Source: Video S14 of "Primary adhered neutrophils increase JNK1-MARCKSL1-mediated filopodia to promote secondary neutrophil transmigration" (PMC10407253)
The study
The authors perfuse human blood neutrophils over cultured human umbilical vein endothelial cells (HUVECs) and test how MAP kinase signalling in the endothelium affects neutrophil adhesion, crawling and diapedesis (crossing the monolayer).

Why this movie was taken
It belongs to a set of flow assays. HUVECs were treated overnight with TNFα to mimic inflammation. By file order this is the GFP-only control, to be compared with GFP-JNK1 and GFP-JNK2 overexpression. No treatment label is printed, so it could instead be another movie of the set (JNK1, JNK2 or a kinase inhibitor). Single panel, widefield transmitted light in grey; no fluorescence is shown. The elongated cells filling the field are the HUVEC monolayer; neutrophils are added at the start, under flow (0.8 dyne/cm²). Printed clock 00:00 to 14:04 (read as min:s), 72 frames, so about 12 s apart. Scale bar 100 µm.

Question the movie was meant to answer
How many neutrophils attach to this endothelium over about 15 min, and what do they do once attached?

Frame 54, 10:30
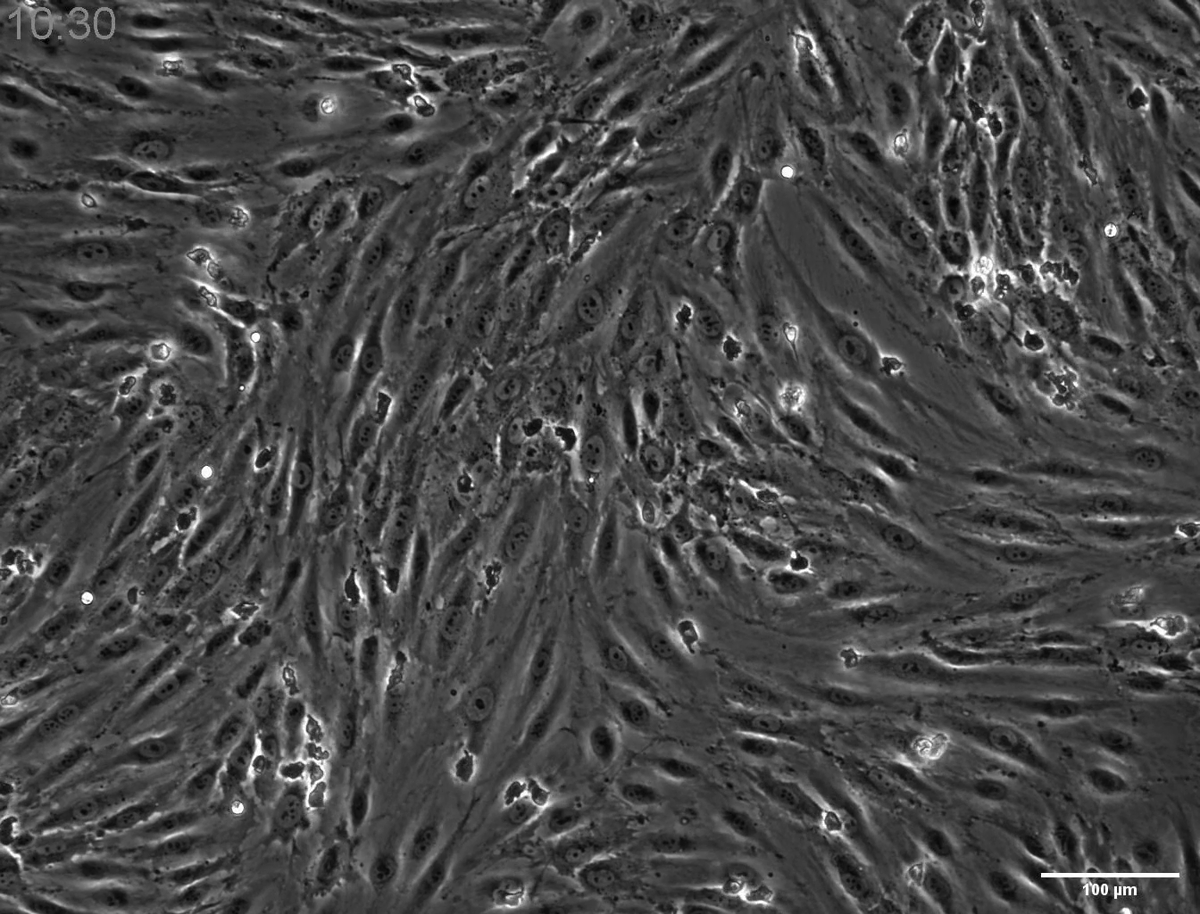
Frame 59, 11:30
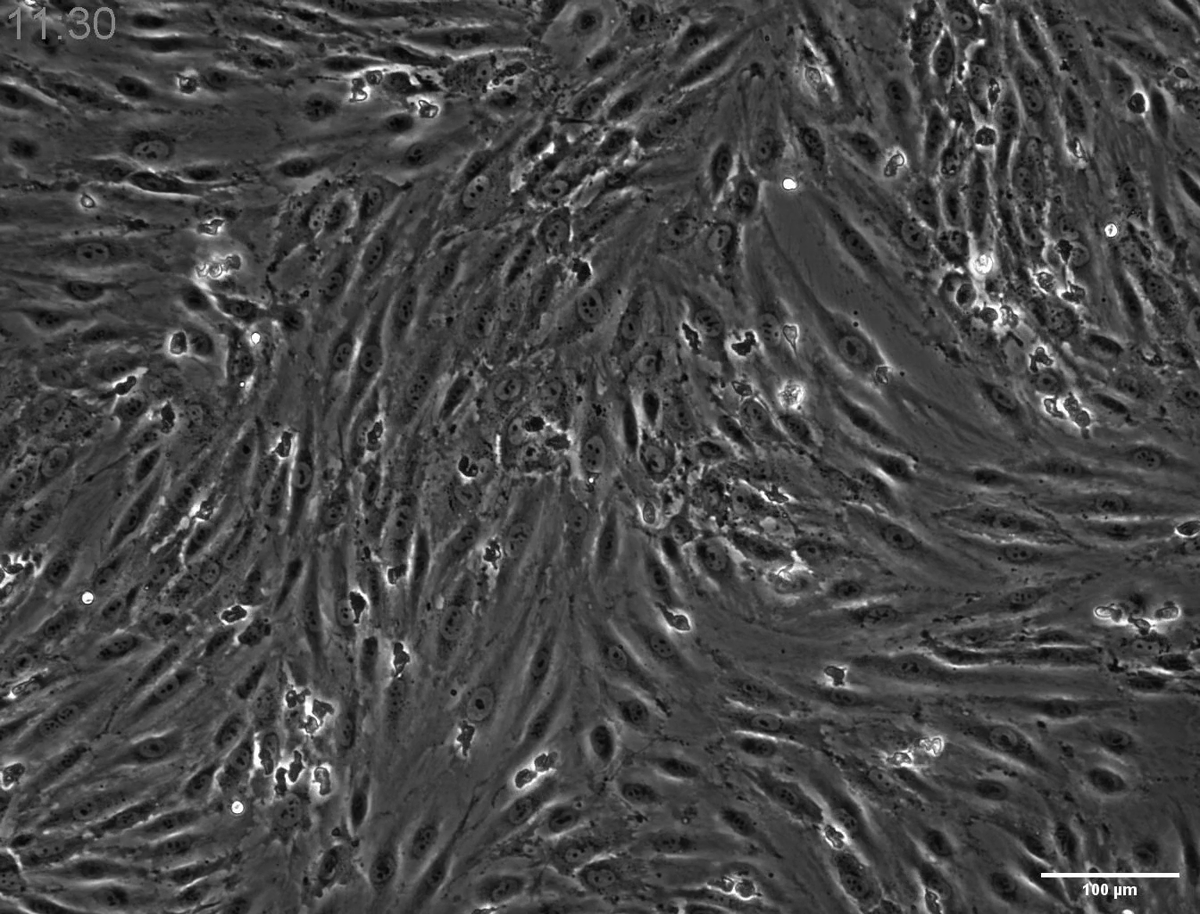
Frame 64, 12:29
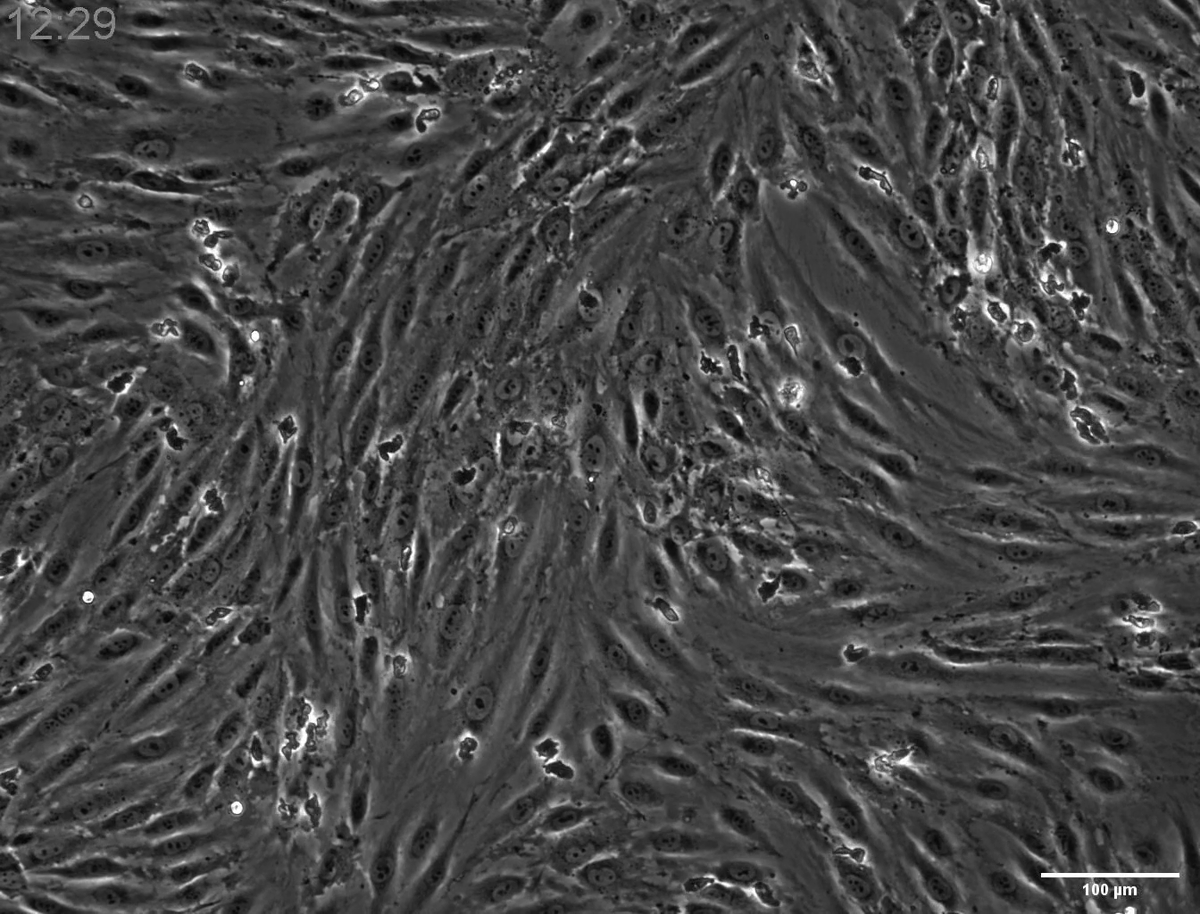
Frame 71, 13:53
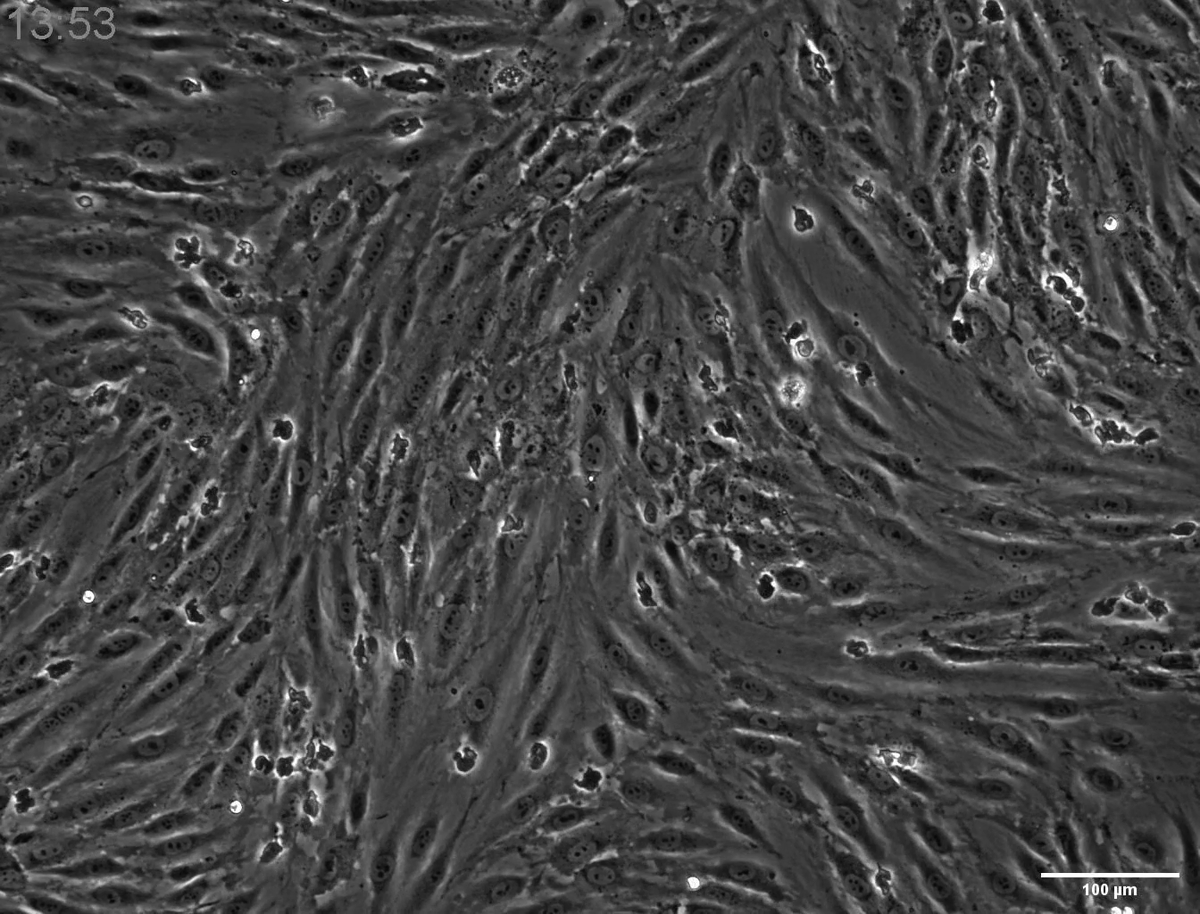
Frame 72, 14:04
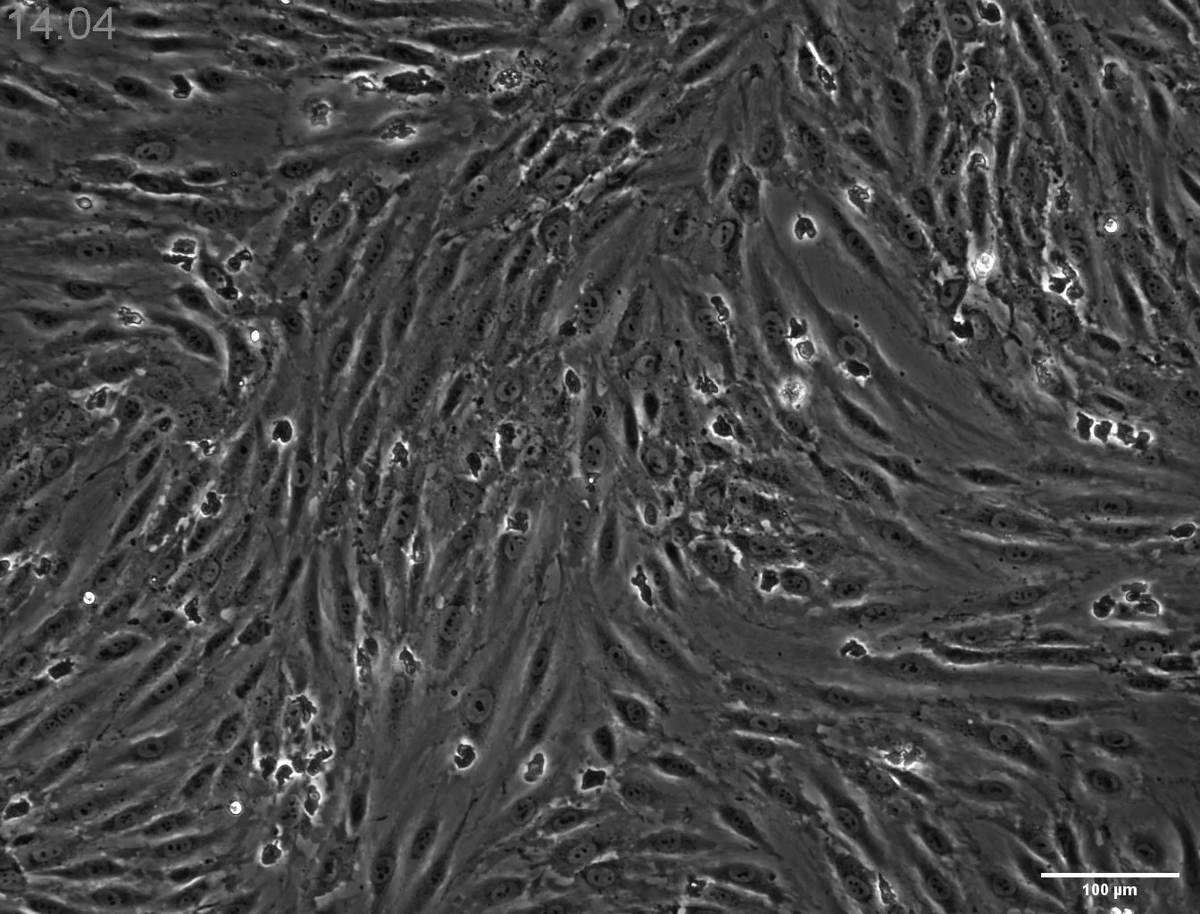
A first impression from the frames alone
One resident neutrophil goes from flat and dark to round and bright, then flat and dark again. Seen: a flat, dark cell gains a bright spot at 12:41, is fully round and bright by 13:16, and is dark and lobed again by 14:04 at the same border. Other cells reverse earlier (06:32 to 07:08). The usual transmitted-light score counts bright-to-dark as transmigration, so this cell could be counted as crossing twice. Inference: either partial entry with withdrawal and a second attempt at one junction, or repeated spreading and rounding on top. Returning to the same border makes a reusable entry site an appealing but unproven idea.

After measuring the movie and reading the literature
A flat neutrophil balls up, then flattens again
One white blood cell lying flat and dark on or under a blood-vessel lining layer balled up into a bright sphere for about a minute and then began to flatten at the same spot; it may have come partly back out through the layer, but the movie cannot show which side of the layer it was on.

What cannot be tested comes first. These movies carry no depth, neutrophil label or junction marker, so they cannot show which side of the endothelium a neutrophil is on or whether there is an opening beneath it. The claim of exit and re-entry needs that test.

What is seen is one cell. It crawls flat and dark along a HUVEC border while a neighbour moves off separately. At 12:41 a three-pixel bright point appears inside its outline; in two frames this grows to 107 px while the dark footprint falls from 186 to 25 px. It stays round for about a minute. In the last frame only 6 bright pixels remain in a dark lobed body of 154 px, about 1 µm from the first point. Drift, focus and passing cells do not explain this. The return to dark rests on one frame.

Similar behaviour appears in 1 of 5 other movies opened: two cells in mmc16, GFP-JNK1 by file order. One is still half bright at the end; the other never becomes fully round. That makes 3 events in 2 of 6 movies, with no denominator of dark cells. Absence elsewhere is weak evidence, because arriving cells swamp the detector and not all candidates were viewed. The other reversals claimed at 06:32-07:08 were not confirmed.

Transient re-emergence is slightly favoured, at about 50%. In all 3 events the bright body starts inside a dark cell, and one forward crossing in the main movie looks like the sequence reversed. Several measurements go against it. The target darkens within 12 s, while two forward crossings took about 60 and 36 s. The second forward cell did not keep a fixed point. The target's core shifted 2.7 µm between two frames, and the repeats ended about 1.8 and 2.1 µm from their start. Round cells on the surface also barely move. Rounding and re-spreading without crossing therefore stands at about 45%, and reuse of one opening at 18%.

Double counting should not affect the published efficacy, which comes from a tile-scan after the movie with cells classed once as above or below. Figure 4, the passages read and the supplement search mention no reversal.

The nearest paper opened, PMC3634075, already notes neutrophils that try to cross HUVEC more than once, and reverse crossing is known in mouse venules. What is left as new is a close time-course of one brief dark-bright-dark cycle under flow. Confocal stacks with labelled junctions would decide it.

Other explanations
(1) Rounding and re-spreading without crossing, wholly above or wholly below: about 45%. For: a thick round cell is bright at either level; staying put is not diagnostic, since round surface cells step only 1.0-1.8 px per frame (medians); the very fast fall to dark suits re-spreading better than squeezing through. Against: the point-like onset inside the footprint, and cells newly on top being bright throughout. The test needed is depth imaging or a bare-substrate film; neither is available. (2) A passing or landing cell over a dark one: about 2%. It occurs elsewhere (mmc14 f67, mmc16 x163 y395), but here the spot grows in place over 3 frames as the dark body disappears. (3) Focus, drift or splice artefact: about 1%. (4) Blebbing or injury: about 2%; follow-up is too short to exclude it.

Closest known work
Nearest paper opened: PMC3634075, human neutrophils on TNFα-HUVEC by phase contrast. Same: bright-above/dark-below reading, and it expressly allows for neutrophils that attempted transmigration more than once with migration between attempts. Differs: static assay; in the passages read, no flat dark cell turning wholly round and bright. Left as new: only a close time-course of dark-bright-dark at one spot under flow, in 3 events. PMC4504024 (opened, passages): neutrophil reverse migration in mouse venules; it cites Buckley 2006 (neutrophils, in vitro) and Bradfield 2007 (leukocytes, HUVEC), neither opened. Differs: in vivo, junction labels, LTB4/ischaemia. PMC9827561 (opened, passages): same laboratory and assay, above/below scoring. PMC12091226 (opened, passages): monocyte nuclei on HUVEC go bright to dim, no reverse transitions observed; other cell type, static. PMC8437435 (opened, passages): crossing at junctional protrusions, no re-emergence found. PMC7190919, PMC8284598: abstracts only.

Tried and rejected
Different-cell explanation: rejected for the target. Automatic reversal count: the 'dark before bright' detector gave 5 events in main, 76 in mmc11, 150 in mmc14, 15 in mmc13, 26 in mmc16 and 3 in mmc17; those viewed were mostly arrivals or passing cells, so no rate is given. It found the target but not the mmc16 x544 repeat, and the strict track-based test missed x590, so each detector misses events. Immobility as proof of anchoring: rejected. Fixed point as a general mark of crossing: not upheld, 1 of 2 forward cells measured. First trace of the x785 forward cell missed it because of a wrong centre and was repeated. Effect of JNK1: not tested, 2 events versus 1. Double counting in the published efficacy: not expected from Methods.

